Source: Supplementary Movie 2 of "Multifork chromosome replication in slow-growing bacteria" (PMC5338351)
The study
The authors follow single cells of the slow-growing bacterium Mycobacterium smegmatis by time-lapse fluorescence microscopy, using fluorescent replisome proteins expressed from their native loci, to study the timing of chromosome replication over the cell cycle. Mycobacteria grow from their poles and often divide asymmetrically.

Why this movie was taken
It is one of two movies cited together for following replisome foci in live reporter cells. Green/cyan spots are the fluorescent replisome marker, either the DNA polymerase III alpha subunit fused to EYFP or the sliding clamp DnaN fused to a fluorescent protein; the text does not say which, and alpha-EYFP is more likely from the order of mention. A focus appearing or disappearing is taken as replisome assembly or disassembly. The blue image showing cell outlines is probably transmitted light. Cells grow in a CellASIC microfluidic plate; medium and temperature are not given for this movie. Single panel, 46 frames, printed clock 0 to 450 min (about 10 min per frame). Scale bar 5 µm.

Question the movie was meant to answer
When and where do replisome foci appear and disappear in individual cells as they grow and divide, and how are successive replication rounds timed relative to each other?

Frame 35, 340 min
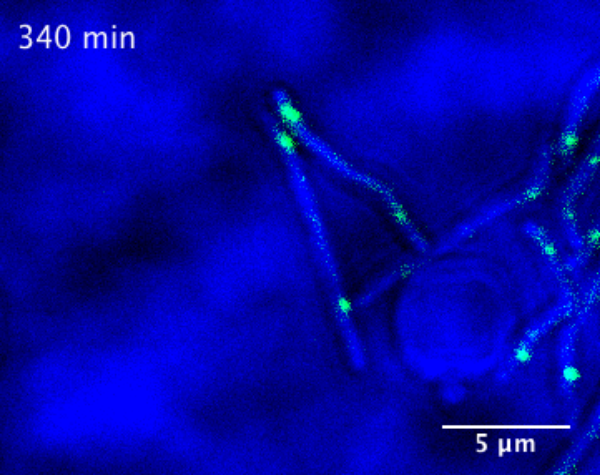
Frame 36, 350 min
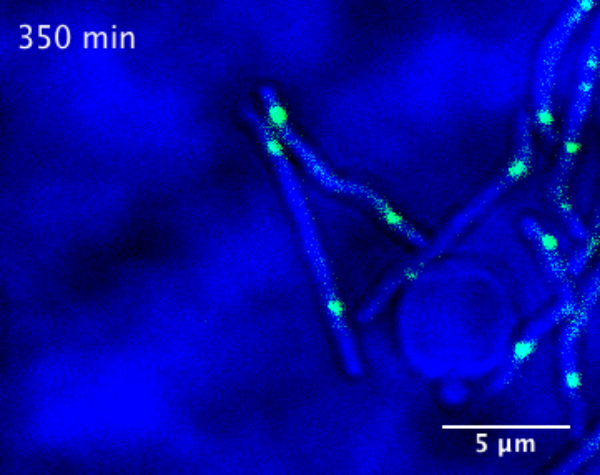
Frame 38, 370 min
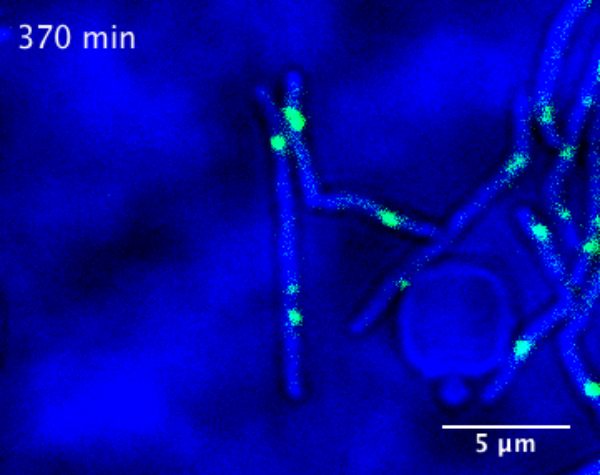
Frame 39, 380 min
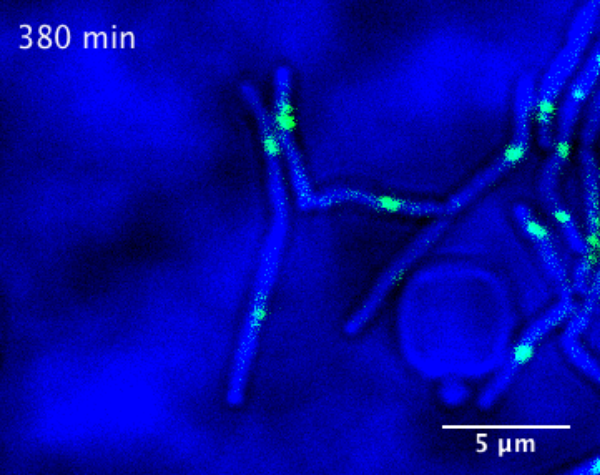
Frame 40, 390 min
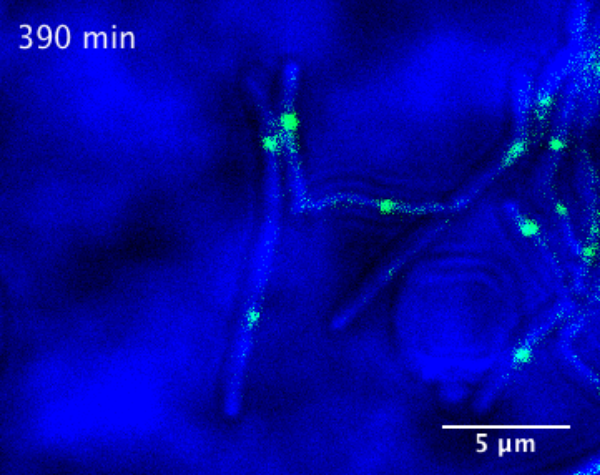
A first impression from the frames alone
Both newborn poles stay silent for about 110 min, then start elongating together, with the replisomes acting as fixed internal landmarks. Seen in frames (rough measurements by eye): in the growing-pole daughter the distance from the near-junction focus to the division-made tip is about 2.1 µm at 290 min and 1.7-1.8 µm at 340-350 min. It then rises to roughly 2.7 µm at 390, 3.1 µm at 410 and 3.5 µm at 420 min. The upright sister's tip-to-focus distance rises over the same period from about 1 µm to about 3.2 µm. In the growing-pole daughter the two foci stay about 6.7-7 µm apart throughout, while the opposite pole also moves away from its nearest focus, from about 2.7 to 4-5 µm. The notes credit elongation to the free pole, but from about 350-360 min both ends appear to lengthen at similar rates. Established knowledge: new poles in mycobacteria start elongating after a delay. Inference: the onset is synchronous in the two sisters and coincides with their tips splaying free and, in the larger cell, with the old replication round ending. Release of the wall link, or a timer running from division, could therefore trigger it. The focus itself could drift instead, but the constant spacing between foci makes that less likely in the larger cell.

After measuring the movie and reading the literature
Two sister bacterial tips start growing together
In one pair of sister mycobacteria, the two tips made by their division barely grew for roughly 70-100 minutes and then began growing at about the same time, an already described growth habit; the DNA-copying spots were poor markers of it because they moved too.

What could not be tested comes first: there is no wall label, no trigger was manipulated, and sister synchrony was timed in one pair only.

Mycobacteria lengthen at their ends, so each division makes two tips that must start growing. The first reader saw both tips of the 230-240 min division silent for about 110 min, then growing together, judged against replisome spots taken as fixed marks.

The distances reproduce: in the larger sister, tip to nearest spot falls from 1.93 to 1.53 µm (290-340 min), then reaches 3.84 µm at 420; both sisters break at 332-335 min. But the yardstick fails. The larger cell's spots move apart from 4.66 to 6.75 µm in 290-340, and at its opposite, growing end the spot-to-tip distance also looks flat until 322 min.

I therefore registered the cells' own bends between frames. At 2 of 2 division-made tips these did not move away until about 310 min, then receded at 0.023-0.029 µm/min; breaks were 306-312 and 304-307 min. The same method found growth of 0.022 and 0.027 µm/min at both opposite ends meanwhile. The upright sister's division kink also recedes from its tip, so sliding spots are not the whole story.

Results against this precision: one window slips by 1.0 µm in a single frame, a simple threshold puts the upright sister at 330-340 and the larger at 320, and one tip is partly hidden. I claim a lag of 65-100 min and onsets within about 20-30 min, in this pair.

Triggers remain untested. Splaying at 340-360 does not precede onset. The larger cell's old spots last until 330, later than the bend-based onset but matching the spot-based one, so that link is disfavoured, not excluded. The upright sister also kinks again at 350-360.

Other movies: delayed new tips by eye in 2 of 4, synchrony timed in 0 of 4. Movie 1's tip waits near 135 min, and an older newborn pole of the upright sister was already growing by 240, so no fixed lag is supported.

The source paper's text passages, all three figures and supplement show only whole-cell elongation. Hannebelle et al. (PMC6978421) already describe the lag and take-off, independent of division and of sibling contact. What remains is one sister coincidence and a caution about spots as landmarks.

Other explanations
(a) Foci slid and tips never grew: unlikely, since shape features and U's kink recede from A; but foci did move apart in 290-340, masking onset. About 0.05 as sole account.
(b) Release of wall link or contact triggers growth: untested here. L's tip is visibly offset from U's at 270-280 though a residual link cannot be excluded; clear splaying at 340-360 does not precede the estimated onset (305-335). Published freeing of poles by AFM does not remove the lag (PMC6978421). About 0.05.
(c) End of the old replication round: L mid-cell foci are seen to 330 and gone by 340. This follows the shape-based onset (about 305) but matches the focus-based one (335), so it is disfavoured, not excluded. In U the focus separates in two at 310-320; no ending is seen. About 0.05.
(d) Shared timer from birth: compatible with one pair, but by eye movie 1 gives one pole a lag near 135 min, so no fixed lag across cells; published SD is 0.8 h. Not separable from chance.
(e) Hidden tip: could fake part of L's silence by a few tenths of a µm; U's tip is visible, so it does not explain U.

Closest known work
PMC6978421 (opened), Hannebelle et al. 2020: same phenomenon in M. smegmatis, by AFM and by phase contrast in a microfluidic device using bends as markers; elongation curves of two sibling new poles (Fig 5b); NETO independent of division and not due to sibling contact. Left as new: only a numerical near-coincidence of onset in one sister pair and a caution about replisome spots as landmarks; no sister-onset correlation was found in the passages read, the rest and its supplement were not read. PMC3438161 was opened but my search words matched nothing, so it is compared by abstract only. PMC5596344, PMC12338722, PMC6007833: abstracts only, related topics.

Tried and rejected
Focus-to-pole distance as pole growth: gives a false silent phase at a growing pole. One continuous bend in U at 240-420 (break 337): curvature sign flips at 340, so two features may be joined. Halo and asymmetry kymographs: contact dominates late frames. L features at 240-260: unstable registration. Movie 1 sister comparison: other pole hidden between pillar and sister. Movie 5: snap precedes the first frame or is out of view, so no lag can be timed. U's B pole as a third newborn pole: it was already growing at 240 min, but its birth lies anywhere between about 140 and 210 min, so its lag may be much shorter than that of the A poles; this counts against a fixed lag.

